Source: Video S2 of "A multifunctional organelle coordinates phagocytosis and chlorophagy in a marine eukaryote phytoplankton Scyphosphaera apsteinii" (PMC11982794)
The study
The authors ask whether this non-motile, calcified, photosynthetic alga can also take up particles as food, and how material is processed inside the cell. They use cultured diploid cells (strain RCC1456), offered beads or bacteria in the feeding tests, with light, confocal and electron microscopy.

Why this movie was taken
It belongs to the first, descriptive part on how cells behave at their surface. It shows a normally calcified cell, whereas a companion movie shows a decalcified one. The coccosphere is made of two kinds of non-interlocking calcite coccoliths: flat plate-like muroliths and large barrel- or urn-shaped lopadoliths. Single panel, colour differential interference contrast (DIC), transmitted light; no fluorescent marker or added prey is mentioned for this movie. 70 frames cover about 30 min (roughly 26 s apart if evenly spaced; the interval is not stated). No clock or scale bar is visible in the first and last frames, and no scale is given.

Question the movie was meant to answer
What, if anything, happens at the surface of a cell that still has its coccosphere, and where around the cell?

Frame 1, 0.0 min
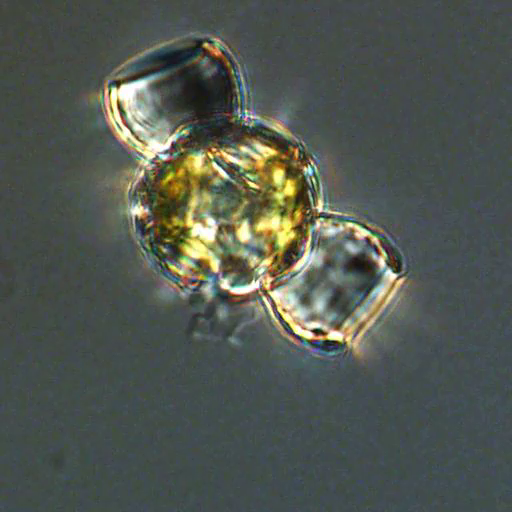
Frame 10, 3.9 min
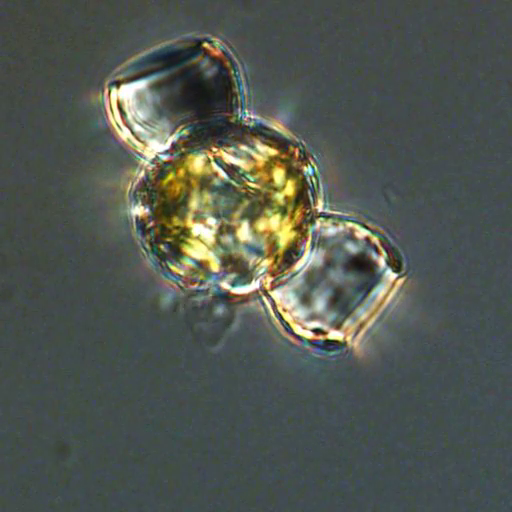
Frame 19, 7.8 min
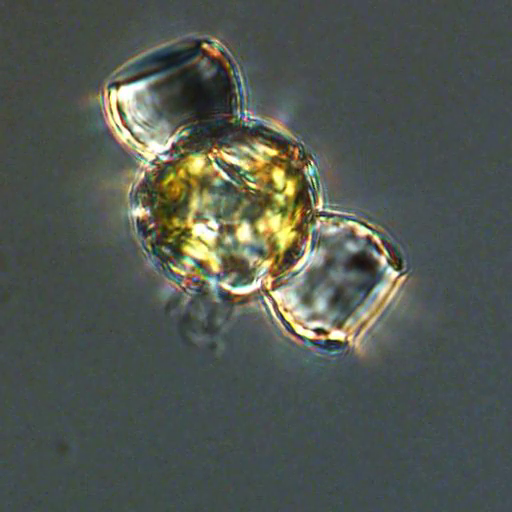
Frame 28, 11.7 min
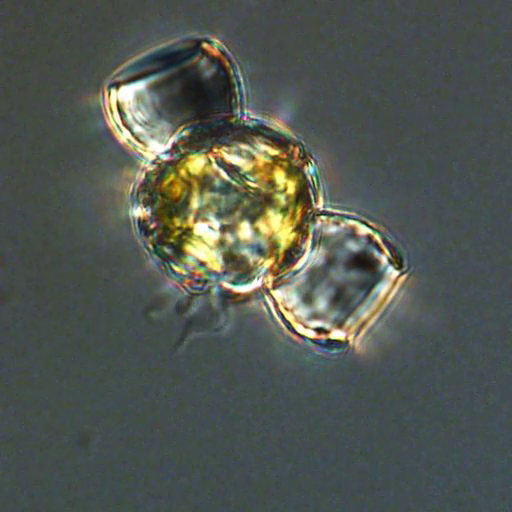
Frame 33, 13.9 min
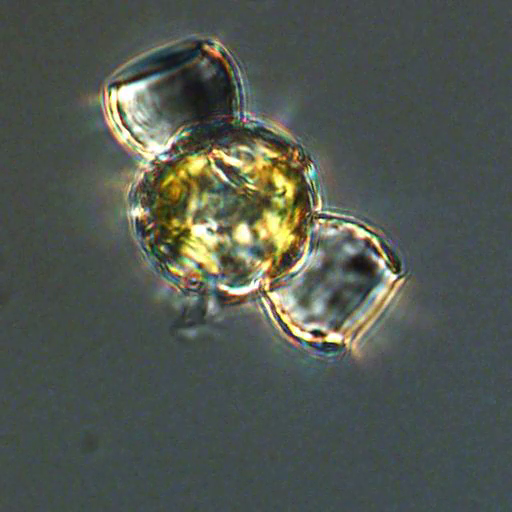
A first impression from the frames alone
A calcified, non-motile cell continuously extends and remodels soft processes through its coccosphere. Seen: thin, low-contrast material at a gap in the shell changes form in almost every interval (spike at 0.4 min, pouch at 3.9, branches at 10-11.7, leaf at 19.6, fingers at 24.3, low lobes at 30.0) while coccoliths and plastids hold still. Known: coccolithophores secrete coccoliths outward by exocytosis, and the background presents this as a non-motile phototroph. Inference: this is living, cytoskeleton-driven membrane passing between non-interlocking coccoliths, so the shell does not bar cell-surface contact with particles. Mucilage is not formally excluded without a label.

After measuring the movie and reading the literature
Shelled alga pushes moving cell processes through shell
In the one shelled cell filmed, thin sheets and fingers at one place on the chalk shell keep changing shape and sometimes reach out and draw back; the source paper already reports this as its own result.

Three things cannot be tested with these movies: whether the moving material is membrane, whether actin drives it, and exactly where it leaves the shell. There is no label, inhibitor, killed control or second filmed calcified cell. With that said, the observation is real and is what the movie was published to show.

Scyphosphaera is a drifting photosynthetic alga enclosed in chalk plates. In the one calcified cell filmed, thin rimmed sheets, spikes, fingers and loops are visible at the lower shell margin in all 70 enlarged frames. Their form changes markedly in 67 of 69 frame intervals, against 2 of 69 for the neighbouring barrel-shaped plate. Restricting to the 56 intervals in which that plate is essentially unchanged, the site still changes in 54. Drift or slight defocus therefore does not explain it. About 30 px outside the nominal shell edge, signal is present in 65 of 65 frames and in none of two empty control arcs. The greatest reach is roughly 8 um, using the bar of Fig. 1d as scale.

Several measurements narrow the first wording. Far reach is not continuous: it is present in 32 of the first 35 frames but 5 of the next 30, with only three clear on-to-off changes. The shell jumps in focus or tilt between frames 65 and 66. Much of the outline is hidden by the large plates, so a single exit is not proven.

Living pseudopodial processes are the best explanation, by inference. The shapes are rimmed sheets and spikes that reform within a frame or two, and a shell-free cell of the same species makes larger sheets of the same kind. Passive slime is unlikely but not excluded; an attached foreign organism less likely still. No particle capture was recognised, so the movie shows processes outside the shell, not feeding.

The source paper says the same: filopodia protrude between coccoliths of calcified cells, made possible by the non-interlocking shell. Fig. 1d shows this cell with an arrow, the supplement describes the movement, and Fig. 10 draws an actin-labelled process passing between two coccoliths around prey. Its electron micrographs that I opened did not show me a process crossing the shell.

Other papers describe a naked amoeboid coccolithophore and an interlocked shell that bars bacteria. All that is left beyond the source is descriptive kinetics from one cell, so interest as a new finding is low.

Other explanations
(1) Mucilage or extruded polysaccharide moving passively: about 6%. For: low contrast, no label. Against: straight spikes and rimmed sheets that reform within one or two frames, likeness to S1. Not formally excluded.
(2) Epibiont amoeba or bacterial cluster: about 2%. For: one localised site. Against: no separate cell body seen, same species makes such sheets.
(3) Drift, focus or diffraction: under 1%. Against: 54/56 shell-stable intervals still change, empty arcs 0/65. Holds only for the frame 65-66 jump.
(4) Blebbing of a stressed or compressed cell: about 1% as sole cause. For: localised; activity reaches less far late in the movie. Against: spikes and flat-ended sheets. Health of the cell not tested.

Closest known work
PMC11982794 (source, opened) is the nearest: same cell, same observation, same explanation. Left over: only descriptive kinetics from one cell (turnover, reach, site persistence).
PMC12383271 (opened): bacteria induce a non-calcified amoeboid form of haploid Gephyrocapsa; amoeboid coccolithophore, but naked.
PMC13493860 (opened): interlocked shell of Coccolithus braarudii bars bacterial attachment; a contrast, different species.
PMC11117637 (opened): phagocytosis in calcified and non-calcified Gephyrocapsa; no process through the shell in passages searched.
PMC5684398 (opened): cytoskeleton in haptophyte biomineralisation; no filopodia passage found.

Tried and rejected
Thresholded area and reach: shell halo fills the mask and values barely vary; replaced by arc occupancy. Sector scan: lopadolith sectors score up to 65/65 from edge jitter, so it cannot prove a unique site. Empty-background correlation: noise only. Video S1 'lamella left' box is crossed by the moving cell body; used only by eye. Claim that activity is steady: rejected, far reach drops from 32/35 to 5/30 frames. Claim of repeated withdrawal: narrowed to 3 on-to-off changes at 140 px. Particle capture: looked for in all 70 frames, none recognised.

